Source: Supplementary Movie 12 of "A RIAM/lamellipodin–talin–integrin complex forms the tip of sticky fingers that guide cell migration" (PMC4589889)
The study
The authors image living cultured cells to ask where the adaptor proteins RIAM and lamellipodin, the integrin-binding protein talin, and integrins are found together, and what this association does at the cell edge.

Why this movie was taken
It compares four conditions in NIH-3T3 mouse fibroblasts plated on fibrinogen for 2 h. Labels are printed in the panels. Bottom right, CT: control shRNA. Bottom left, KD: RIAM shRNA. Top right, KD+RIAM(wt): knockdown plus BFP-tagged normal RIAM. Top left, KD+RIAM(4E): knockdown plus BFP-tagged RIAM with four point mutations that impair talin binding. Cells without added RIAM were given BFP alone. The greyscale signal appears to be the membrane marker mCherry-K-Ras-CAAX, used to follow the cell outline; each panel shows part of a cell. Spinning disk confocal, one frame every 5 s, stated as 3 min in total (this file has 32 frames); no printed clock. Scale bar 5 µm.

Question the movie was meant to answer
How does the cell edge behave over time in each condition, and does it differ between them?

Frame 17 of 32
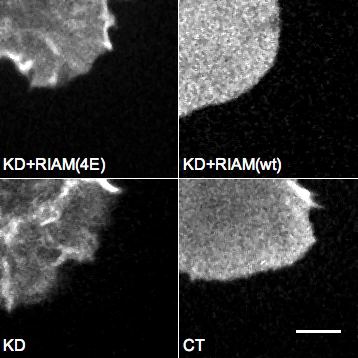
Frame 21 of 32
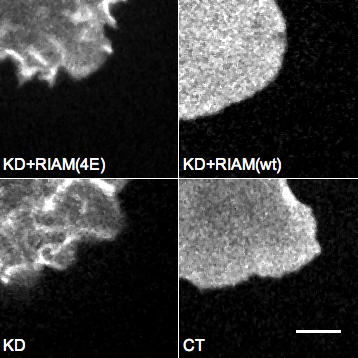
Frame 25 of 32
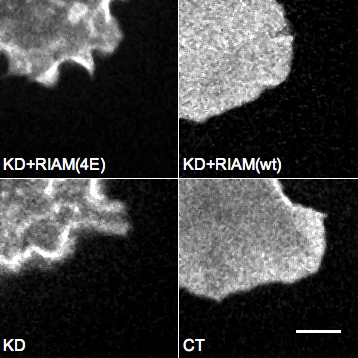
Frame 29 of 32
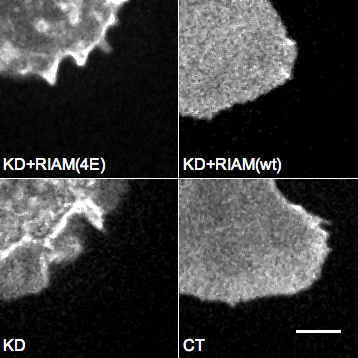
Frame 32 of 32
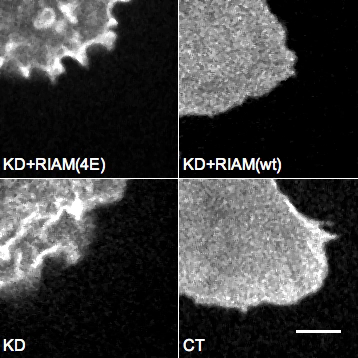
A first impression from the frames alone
A small cusp travels sideways along the control's advancing edge for at least 75 s. Seen: a pointed tip appears on the lower margin at about frame 17 near the left border. It can be followed in nearly every frame to frame 32, shifting steadily toward the right corner by about 5-6 µm while the edge moves out about 3 µm (read by eye; roughly 75-80 nm/s sideways). Stage drift is unlikely, because the upper flank draws in the opposite way and the right corner moves differently. Known: filopodia and microspikes in lamellipodia can drift sideways when their actin bundles grow obliquely to the edge. Inference: the cusp is a tilted bundle, or the junction between two protrusion lobes that moves as a lateral wave. It contrasts with the 4E cell, where the lowest spike stays near one spot, so the spikes in the two cells are probably different structures: a polymerising, mobile tip and a tethered remnant. The notes treat the lower margin only as advancing or notched.

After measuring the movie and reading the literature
A small edge tip travels sideways in control
In the one control fibroblast shown, a small pointed corner on the advancing edge slides sideways about 6 µm in 75 s, nearly twice as fast as it moves forward; what drives it cannot be seen with a membrane label.

The mechanism cannot be tested here: the movie shows membrane only, one cell per condition, and one event. What is secure is the motion. In the control cell a small tip on the lower margin is the most prominent feature in 16 of 16 frames from 17 to 32, never steps backward, and stands about three times higher than the next bump in 9 of 9 detection settings. It travels 5.8 µm sideways and 3.6 µm down, 81 and 48 nm/s, close to the first reader's estimate.

Drift is not the whole answer, but the reader dismissed it too quickly. Other shallow bumps on the same margin also move right, median about 42 nm/s, so half the speed may be shared. One notch stays still and the upper flank moves left. My interior drift test failed its control.

The tip changes character. A stretch of edge at the panel border retreats in frames 16-18 and the tip begins as the lip of that step. In frames 19-24 it sits where the two flanks meet, as a corner should. In frames 25-28 it runs ahead of that meeting point, the kink nearly vanishes, and the nub remains. So a simple junction of two lobes fails for the later part, and a simple tilted bundle is not what the first part looks like. The averaged late nub tilts 0-20°, whereas growth along its own path would need about 60°, and 15-20° would need faster retrograde flow than the range quoted for fibroblasts. But frames 25-27 lean more, and so small a nub may not report a buried bundle. At 4 of 5 columns the edge slows after the tip has passed; the fifth does not, and geometry contributes. I favour a travelling corner that becomes a microspike (50%) over a drifting bundle throughout (42%). Neither is shown.

The contrast with the 4E cell fails: one 4E spike is fixed, another moves 3.4 µm in 45 s; the rescued cell has a slower tip. Nothing follows about RIAM. Of three other movies, one, in PtK1 cells, has an actin-filled spike sliding along the margin.

The paper plots only protruded area and does not mention sideways motion. Lateral drift of bundles and filopodia is already described, in fibroblasts and on protruding lamellipodia. This is a real, well-measured instance of known edge behaviour; only the shape change is left as new, and it was seen once.

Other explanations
1. Oblique actin bundle drifting sideways from the start (about 42%). For: steady motion; a nub that outlives the kink and runs ahead of the flank crossing; one LifeAct-filled example in Movie 5; documented in fibroblasts. Against: a bundle growing along its own path needs about 60° tilt; one tilted 15-20° needs 184-266 nm/s of retrograde flow on top of edge advance, while 25-30° needs 100-134 and a check quotes 10-140 nm/s. Measured tilt is 0-20° on average, though the 0.55 µm blurred nub may not report the buried bundle. No brighter root: 1.19 at the tip against 1.25-1.32 nearby, but a membrane label gives no positive control.
2. Stage or whole-cell drift as the full explanation (about 5%). For: shared rightward motion of other bumps. Against: still notch, opposite upper flank, about 38 nm/s excess.
3. Unrelated bumps joined by eye (under 1%): excluded, 16 of 16 frames and 9 of 9 settings.
4. CT mobile tip against 4E tethered remnant: not supported. One 4E spike is fixed in frames 23-32 (net 0.2 µm), another moves 3.4 µm at about 78 nm/s (73 left, 27 up) in frames 14-23. One cell per condition.

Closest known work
Nearest opened: PMC7296148, lateral drift and fusion of actin bundles in fibroblasts, v_lateral = v_retro x tan(tilt). Same: edge bundles travel sideways. Differs: disk-shaped cells on micropatterns, bundles visible, mean tilt 49°; here only membrane and little visible tilt.
PMC2910478 (opened): lateral filopodia moving along a lamellipodium that keeps protruding; no obvious talin, paxillin or vinculin on them, unlike stationary ones. Same: lateral tip on an advancing edge. Differs: long visible filopodia.
Oldenbourg et al. 2000 (PMC1300720, not available; known through PMC7296148): growth-cone filopodia.
PMC3305346 (abstract only): curvature waves in Dictyostelium at about 35 µm/min, roughly seven times faster.
Left as new: only the shape detail, a corner born at a retraction step that turns into a nearly upright nub, seen once.

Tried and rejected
Interior registration as a drift test: failed its synthetic control. Bright bundle root: none, no positive control. Cusp-aligned edge speed as proof of a wave: rejected as geometric; fixed-column version gives 4 of 5 and is only weak support. Pure corner for the whole track: rejected by frames 25-28. CT versus 4E mobility contrast: rejected. Movie 3 LifeAct edge kymograph as a repeat: moving bands may be an arc crossing the margin.

